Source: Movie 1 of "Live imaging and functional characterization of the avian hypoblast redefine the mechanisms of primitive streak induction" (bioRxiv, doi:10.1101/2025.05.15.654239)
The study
The authors film and manipulate the hypoblast, the extra-embryonic cell layer under the epiblast, in quail embryos cultured outside the egg, to learn how it behaves around the time the primitive streak forms.

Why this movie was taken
It is the basic description of the hypoblast in unperturbed embryos. Transgenic quail embryos express memGFP (membrane-bound GFP) and are imaged by confocal from the hypoblast side, from 2 h to 12 h after laying, one frame every 6-20 min. Colour codes depth (Z), not different markers: blue is the surface of the deep layers, magenta/orange the superficial layer. The movie has four titled parts, so the clock probably restarts: (1) overview (scale bar 1 mm) with two close-ups (100 µm) at sites 1 and 2; (2) flows computed by particle image velocimetry (PIV), with two tracked regions; (3) PIV flows and a deforming grid; (4) flows averaged over embryos (9 filmed), arrows showing total (black), rotational (green) and divergent, i.e. area-change (magenta), flows. Posterior is probably at the bottom.

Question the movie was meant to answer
How do hypoblast cells and the whole layer change, move and deform during this period?

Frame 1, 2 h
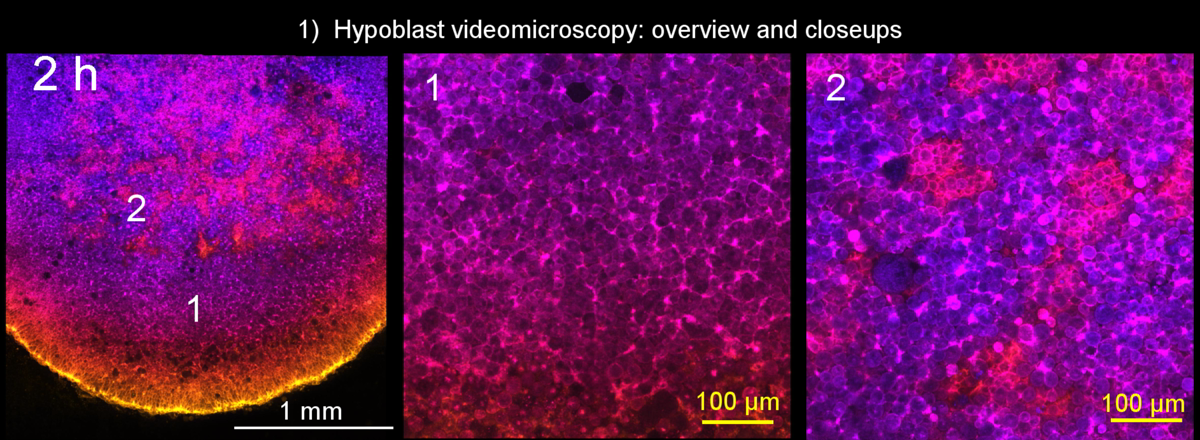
The hypoblast is a thin, extra-embryonic sheet lying between the epiblast and the yolk. In avian embryos, it is known to form from islands of cells shed by the epiblast, joined by cells spreading forward from the posterior margin. It secretes inhibitors of Nodal signalling, such as Cerberus, that restrain streak formation, and is later displaced by endoblast and definitive endoderm. Meanwhile the epiblast contracts and flows toward the future streak. The film asks how hypoblast cells change, move and deform during this period; whether they crawl on their own or are carried by the epiblast is one question such motion could inform.

At 2 h the layer looks immature and incomplete. Near the posterior margin (site 1), memGFP outlines rounded cells, many roughly 20 µm across and probably still yolk-laden, with bright, irregular membrane accumulations wedged between them. These could be protrusions or small, squeezed cells; a still frame cannot decide. Further anterior (site 2), deep cells form uneven clusters, and between them patches of smaller, tightly packed polygons appear at the depth of the superficial layer. These are most likely epiblast exposed through gaps in the hypoblast. The deep cells therefore seem to form a loose, patchy layer rather than a continuous, flattened epithelium.

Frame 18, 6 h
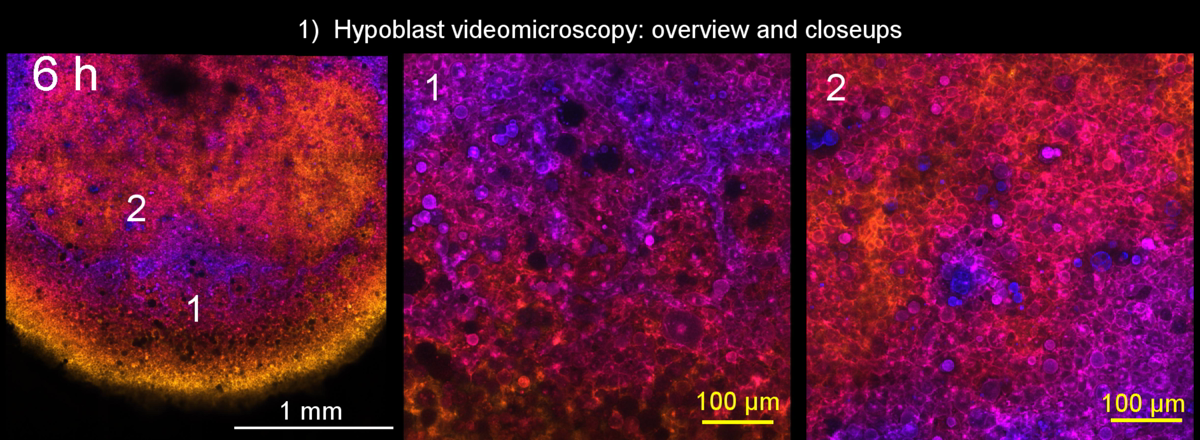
Over these four hours the hypoblast appears to mature from clumps of rounded cells toward a flatter, more continuous sheet. At site 2, the sharply bounded windows onto presumed epiblast shrink or blur by about 3-4 h. By 6 h, memGFP traces a fine, irregular membrane mesh across most of the area, with some rounded cells still on it. Deep cells have probably flattened, spread over the gaps and joined their neighbours. Loss of deep cells, exposing more epiblast, would give a similar depth shift, and some of that shift could be whole-embryo drift in Z.

Drift alone cannot explain the relief that develops posteriorly: between sites 1 and 2, a band of cells stays deep and becomes distinct from about 5 h, while the tissue anterior to it reads more superficial. This could be a thicker posterior hypoblast, or cells arriving from the margin. At site 1, the bright membrane wedges fade and a finer texture replaces the packed round cells, fitting remodelling of cell contacts. Directed migration is not resolved here.

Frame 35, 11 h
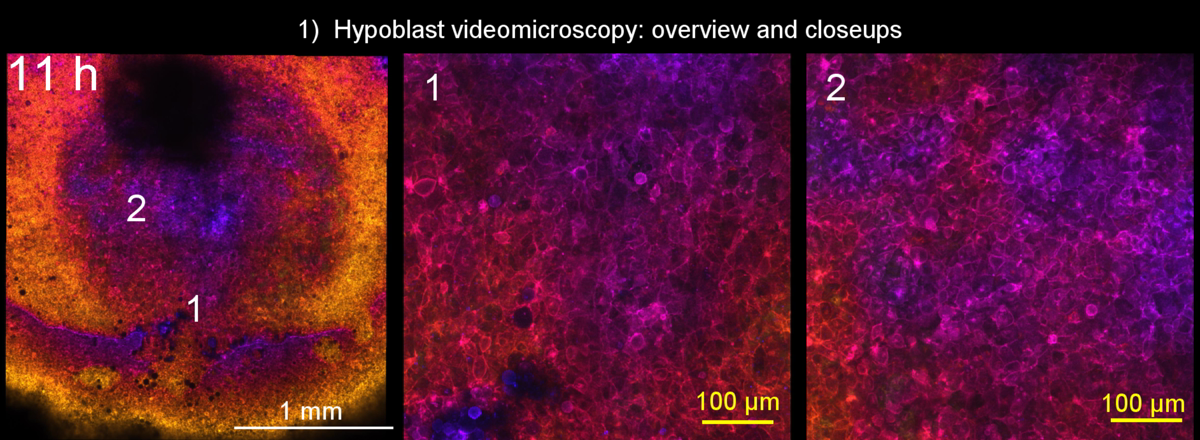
The hypoblast now appears to stretch along the anterior-posterior axis while its cells join into a continuous epithelial sheet. From 6 h the central deep patch shifts anteriorly by very roughly 0.2-0.3 mm, while the paired arcs at the posterior border sharpen and retreat posteriorly by about 0.4-0.5 mm. The close-ups travel with the tissue: site 1 has been carried about 0.1 mm anteriorly, nearly all of it by 9 h, and site 2 slightly sideways. The change in texture therefore happens largely within the same territories. At site 1, rounded cells and dark inclusions move out mostly posteriorly as the tissue stretches, and memGFP comes to outline larger, closely joined polygons; site 2 becomes a similar mesh. Flattening in place is the likelier reading, although local cell exchange remains possible.

The arcs probably mark the inner edge of the thicker, yolky germ wall or the marginal zone. Tissue anterior to them could extend by cell spreading, rearrangement or traction from the moving epiblast; these frames cannot distinguish these.

The deep area widens gradually into a large disc by 10-11 h, with the mesh crossing its edge, so the depth difference I attributed to thicker hypoblast or arriving cells may largely be bending of the blastoderm. A sudden shift in apparent depth across the whole field between 10 and 11 h looks like refocusing, so depths before and after it are not directly comparable.

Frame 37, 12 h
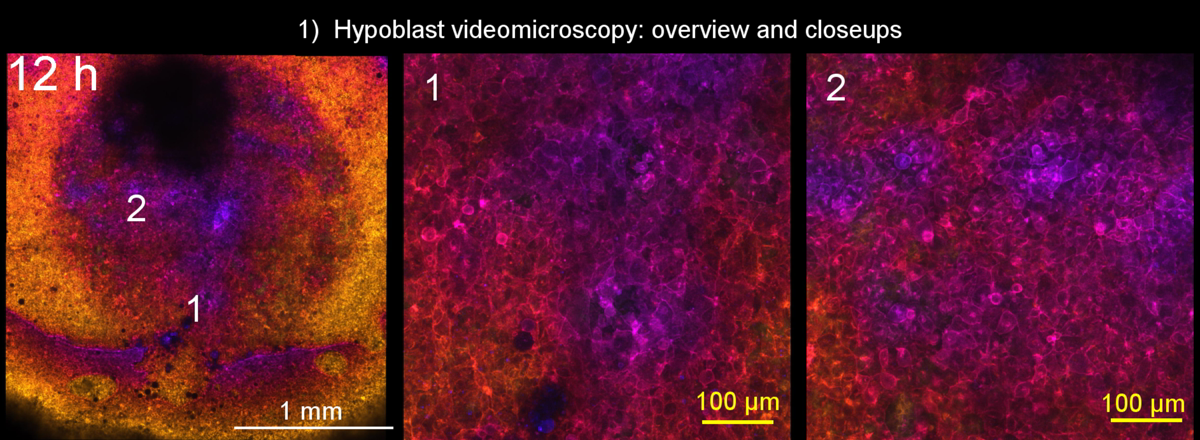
The hypoblast keeps extending along the anterior-posterior axis. Posterior arcs retreat another 70-90 µm, and at site 1 a dark, probably yolky inclusion moves about 30 µm posteriorly while a rounded cell roughly 110 µm anterior to it barely shifts. This gradient argues against simple whole-embryo drift, although a cell lying loosely on the sheet would be an imperfect landmark.

Around the midline, the broad deep patch fades, leaving a narrower deep ridge that runs toward site 1. Close up, memGFP-rich cells form compact deep clusters, one emerging at site 1 around darker spaces. Hypoblast cells may be gathering or piling up there, or the forming streak may be pushing them down; the streak itself is not identifiable. Broad bending alone, which I favoured earlier, does not readily explain such local clusters, so the hypoblast is probably a connected sheet of uneven thickness. Several cells at site 1 look rounder and brighter at their membranes; mitosis or loosening from the sheet could explain this, but no division is visible.

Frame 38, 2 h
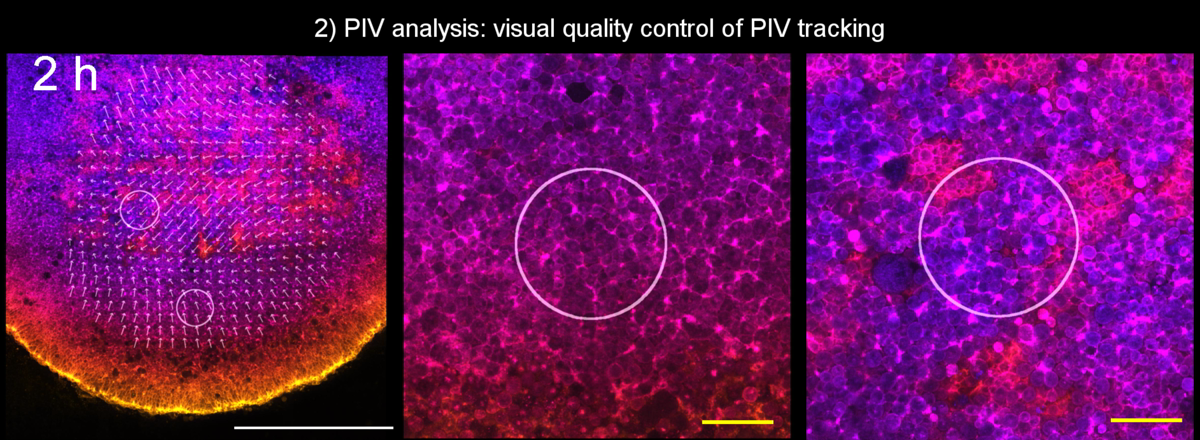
The clock restarts at 2 h, so this is the early, patchy hypoblast again and not a reversal of maturation. The new information is its motion: even while loose and incomplete, the layer already moves in coordinated streams, with neighbouring velocity arrows changing direction gradually. Cells near the posterior margin move anteriorly, while those around site 2 move posteriorly and toward one side. The streams meet between the two sites and turn sideways, so tissue there is probably being compressed along the anterior-posterior axis. Anterior to site 2 the streams separate, which would stretch the layer. The shared sideways component could be embryo drift or real asymmetry.

The meeting zone lies roughly where the deep band later appeared, so converging flow may help thicken it. My earlier account of anterior-posterior extension therefore does not hold everywhere at this stage. PIV cannot say whether cells crawl or are carried, and exposed epiblast may contribute to the signal. The circles mark regions to be followed; they have not yet deformed.

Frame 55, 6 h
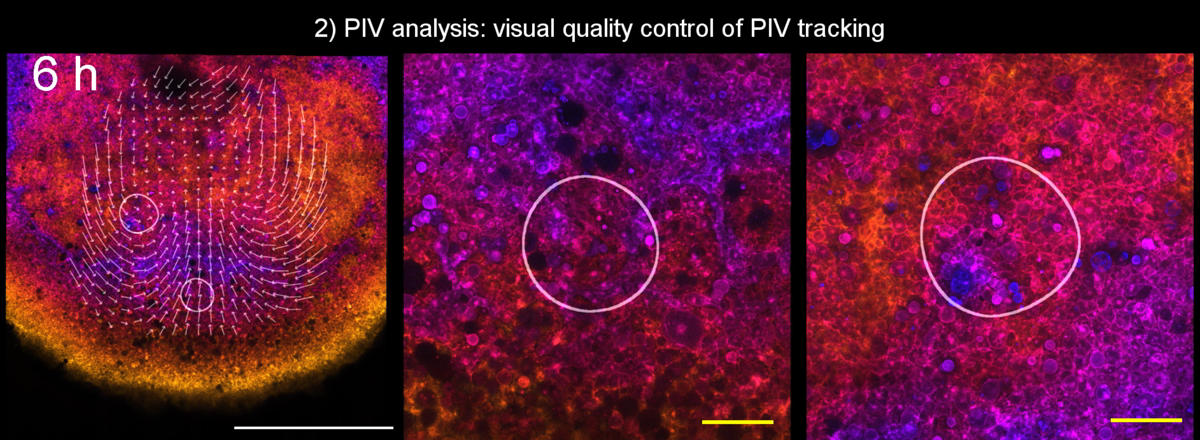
The hypoblast switches from weak, drifting motion to a coherent pair of counter-rotating flows. Its streams weaken around 4-5 h, then reorganise and accelerate by 6 h: lateral tissue moves posteriorly and turns inward, while midline tissue moves anteriorly and slows toward the centre. The shared sideways motion seen at 2 h has largely gone, so it was probably drift or transient rather than lasting asymmetry.

This resembles the polonaise movements known in the epiblast before streak formation, so traction from the epiblast is a plausible driver. Active hypoblast crawling, or epiblast signal contributing to PIV, is not excluded.

The region followed at site 1 contracts by roughly 10% in each direction, about 20% in area, beginning before the flow speeds up. Site 2 changes little in area. Local contraction fits cells crowding into the deep midline area, although cell shrinkage or loss could contribute.

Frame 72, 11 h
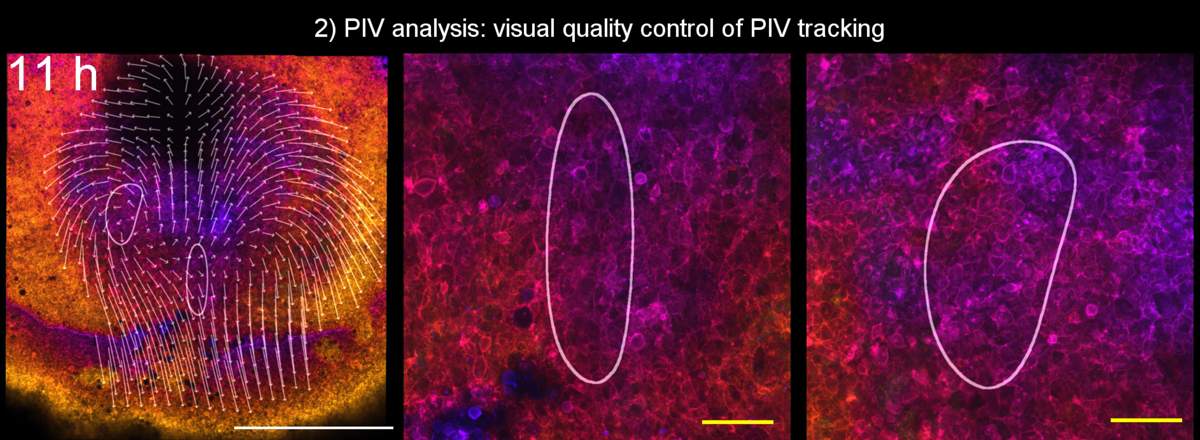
Expansion is added to rotation in the hypoblast, and its posterior midline converges before it extends. From 6 to 9 h the twin vortices strengthen, and the tracked midline region narrows by more than a quarter while lengthening by only about a tenth, so it loses nearly a fifth of its area and crowding continues. After about 9 h it lengthens quickly, ending about twice as long as at 6 h and about 40% larger in area. The posterior flow reverses too: tissue there streams toward the margin while tissue further anterior still moves anteriorly, pulling the midline apart. Site 2, near one vortex centre, follows the same sequence: it loses almost a fifth of its area by 8 h, then grows to nearly 40% above its 6 h size. The switch from crowding to area gain is therefore not confined to the midline.

By 11 h the site 1 region is more than three times as long as wide, but its cells show only a slight bias toward that axis, so they probably change neighbours as well as flatten. Streak elongation, spreading of the hypoblast itself and outward pull from the expanding blastoderm, known to spread by edge crawling (PMC9490332), could all contribute.

Most of the posterior stretch therefore comes after 9 h. Anterior vectors over the dark area are less reliable.

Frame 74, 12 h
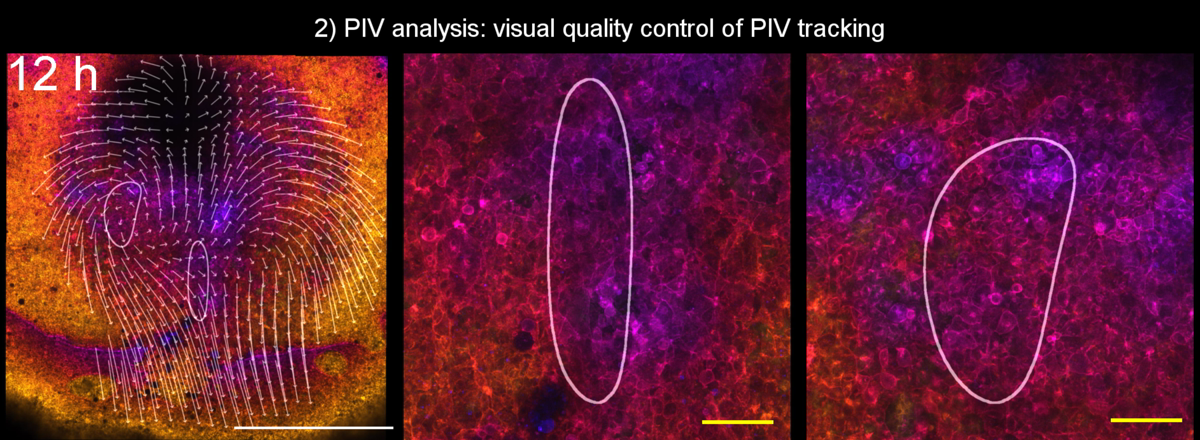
The posterior midline keeps pulling apart along the anterior-posterior axis, and the hypoblast there gains area as it extends. The tracked site 1 region lengthens by about 12% while narrowing only about 3%, so its area rises by roughly 10%; site 2 gains 7-8%, almost entirely in length. Neighbour exchange at constant area cannot account for this alone, so cell flattening or added cells probably contribute; no division is resolved.

Visible landmarks support the tracking. The dark inclusion posterior to the region's centre moves about 30 µm posteriorly, like the nearby contour, a rounded cell level with the centre barely moves, and a bright cell near the anterior end shifts slightly anteriorly.

A deep cluster with darker gaps, already faint at 11 h, becomes distinct in the posterior part of site 1 while the region expands. This weakens my suggestion that in-plane gathering piles cells up there. Local bulging, pressure from the forming streak or cells arriving from the epiblast are alternatives, but their origin is not visible.

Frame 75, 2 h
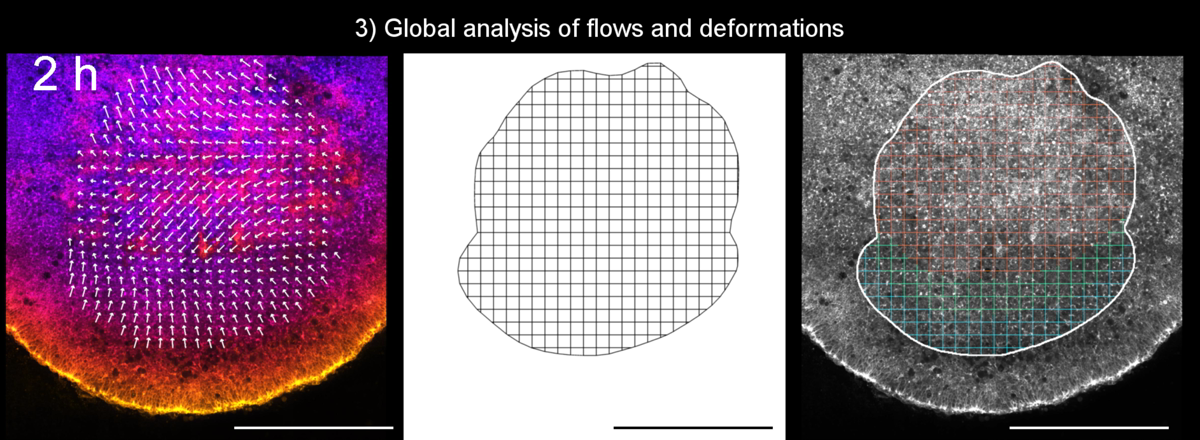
The clock restarts again, so this is the immature layer at 2 h, not a return from the 12 h state. The flow matches the earlier 2 h map: posterior cells move anteriorly, while central tissue moves posteriorly and sideways. The grid is still undeformed. Each square spans about 80 µm, or roughly four of the larger rounded cells, so it will report how tissue stretches, shears or changes area, not what single cells do.

What is new is the division of the layer into a large anterior territory and two successive posterior crescents. In the study's scheme for this stage, these correspond to the loose hypoblast islands, a transition zone, and the denser posterior hypoblast crescent (Koller's sickle), all inside the germ wall. No lineage marker is shown in this movie, so the boundaries rest on cell density and position. The opposing streams meet roughly where the islands border the transition zone, so early compression probably lies near that boundary. Following the territories should show whether posterior tissue advances beneath the epiblast and which of them supplies the late midline stretch.

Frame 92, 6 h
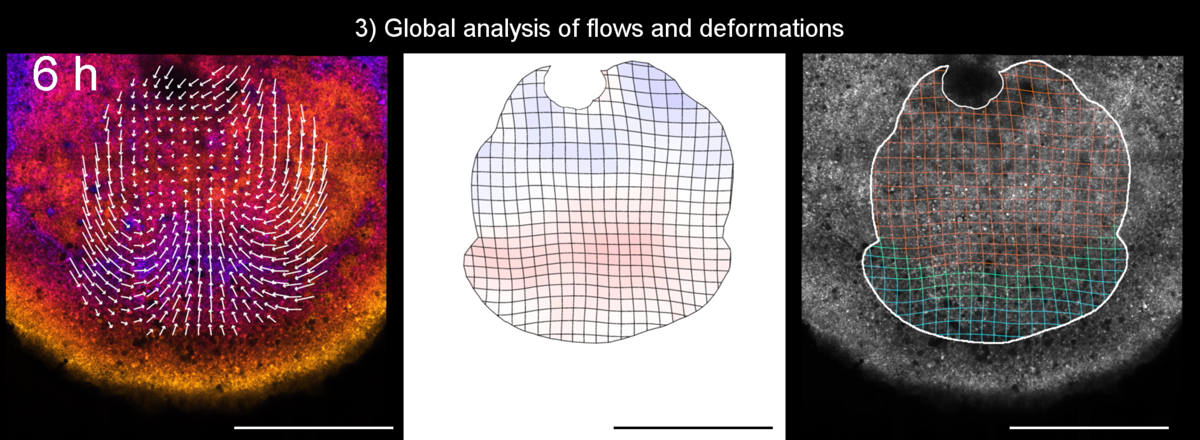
The transition zone of the hypoblast contracts while the anterior islands spread, and this pattern is established before the twin vortices form. By about 3 h the grid already shows a transverse band of smaller squares around the border between islands and transition zone, with enlarged squares further anterior. This confirms the compression I inferred from the opposing streams. By 6 h over nine-tenths of the transition zone has shrunk, against about a third of the posterior hypoblast crescent and a quarter of the island territory. The flow weakens, and as the vortices appear near 6 h, contraction deepens toward the midline, where medial inflow meets slowing anterior movement. The vortices are too recent to explain most of the accumulated deformation.

At the midline the crescents move forward almost as a unit: their posterior limit advances about 75 µm and their border with the islands about 60 µm. Tissue shifts anteriorly a little while crowding along the front it meets, rather than invading far under the epiblast.

Anterior expansion fits deep cells flattening into a sheet. The contraction could reflect coupling to the epiblast, which is known to contract near the margin, or active shrinkage. The dark anterior region is excluded from analysis; whether it is a true gap or tissue out of focus is unclear.

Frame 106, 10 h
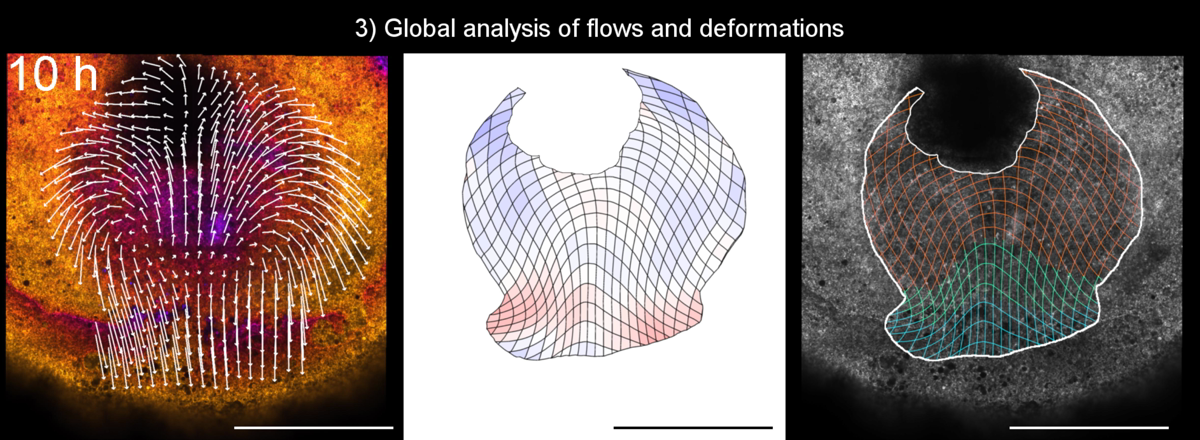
The hypoblast is remodelled by rotation and midline extension, which turn its flat posterior crescents into an anterior-pointing peak. From 6 to 8 h, the strengthening vortices carry midline tissue anteriorly and lateral tissue posteriorly, bending the grid into an arch as contraction spreads and deepens along the midline. Near 9 h the posterior flow reverses. By 10 h the streams part within the transition zone, posterior to its peak, and midline squares become tall and narrow while recovering roughly their starting area. Contraction persists mainly in two posterolateral patches, and the anterior flanks expand.

Midline crescent tissue lengthens by roughly 60%, with the transition zone and the posterior hypoblast both contributing, and their border with the island territory advances about 0.2 mm. Tissue thus invades anteriorly only at the midline, while the anterior territory bends around it. Traction from the epiblast's streak-forming movements would fit this pattern, but the grid cannot separate neighbour exchange from cell-shape change. The enlarging anterior gap may reflect tissue leaving the imaged depth.

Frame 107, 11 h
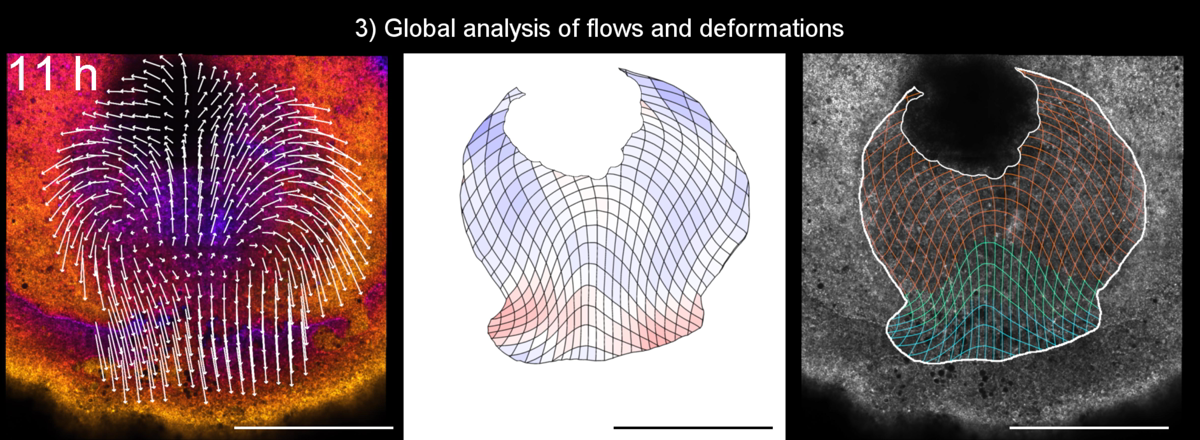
The hypoblast is now in a phase dominated by stretching: the twin vortices persist, but tissue gains area almost everywhere. Only about a quarter of an hour separates this moment from the previous one, so the changes are small but continuous. Around a nearly stationary divide within the transition zone, midline tissue still streams anteriorly and posterior tissue toward the margin, with speed rising with distance from it. The crescents' posterior limit and the deep arc at the posterior border both retreat by about 20-25 µm, while the peak creeps forward by roughly 10 µm. The midline advance therefore continues, only more slowly than at 8-9 h, and the crescents lengthen in both directions at once.

Midline and flank squares enlarge, and the posterolateral contraction patches pale, so earlier contraction is partly reversing there. Cell flattening, driven by the hypoblast's own spreading or by outward pull from the expanding blastoderm and combined with streak elongation, is a plausible cause; added cells are not excluded. A sudden change in apparent depth across the whole field at this moment looks like refocusing and does not interrupt the tissue motion.

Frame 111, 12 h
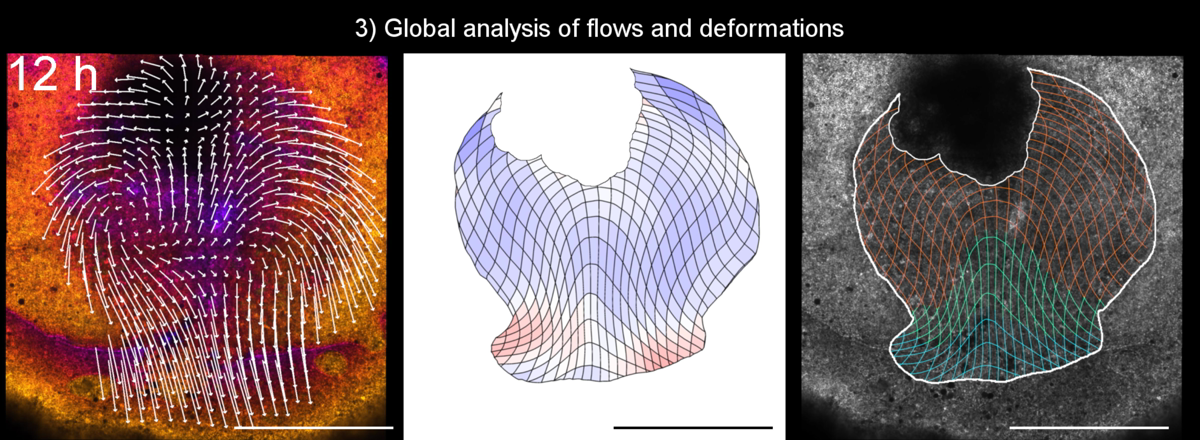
The posterior hypoblast keeps stretching at a gradually rising rate, and the layer keeps gaining area. The crescents' posterior limit retreats roughly 130 µm at the midline in a little over an hour, compared with about 75 µm per hour during the 10 h interval, and the deep posterior arc retreats about as far. The transition zone's peak advances only some 40 µm, a slow continuation of the midline advance, and the crescents lengthen there by about a fifth. Their overall width hardly changes while the island territory widens by about 5%, so the pull is mainly anterior-posterior behind the divide and more multidirectional ahead of it.

The twin vortices persist, and on at least one flank tissue level with the divide now flows more clearly toward the midline, probably feeding the extension. The mapped area grows by about a tenth. Most of the transition zone, the most contracted territory at 9 h, is now larger than at 2 h; contraction remains mainly at the sides of the posterior crescent. This fits cell flattening plus rearrangement, with spreading by the hypoblast itself, blastoderm expansion and the elongating streak as possible drivers; no force is measured here.

The anterior gap's edge shifts posteriorly against the local flow and changes outline irregularly, which favours tissue leaving the imaged depth over a hole being pulled open.

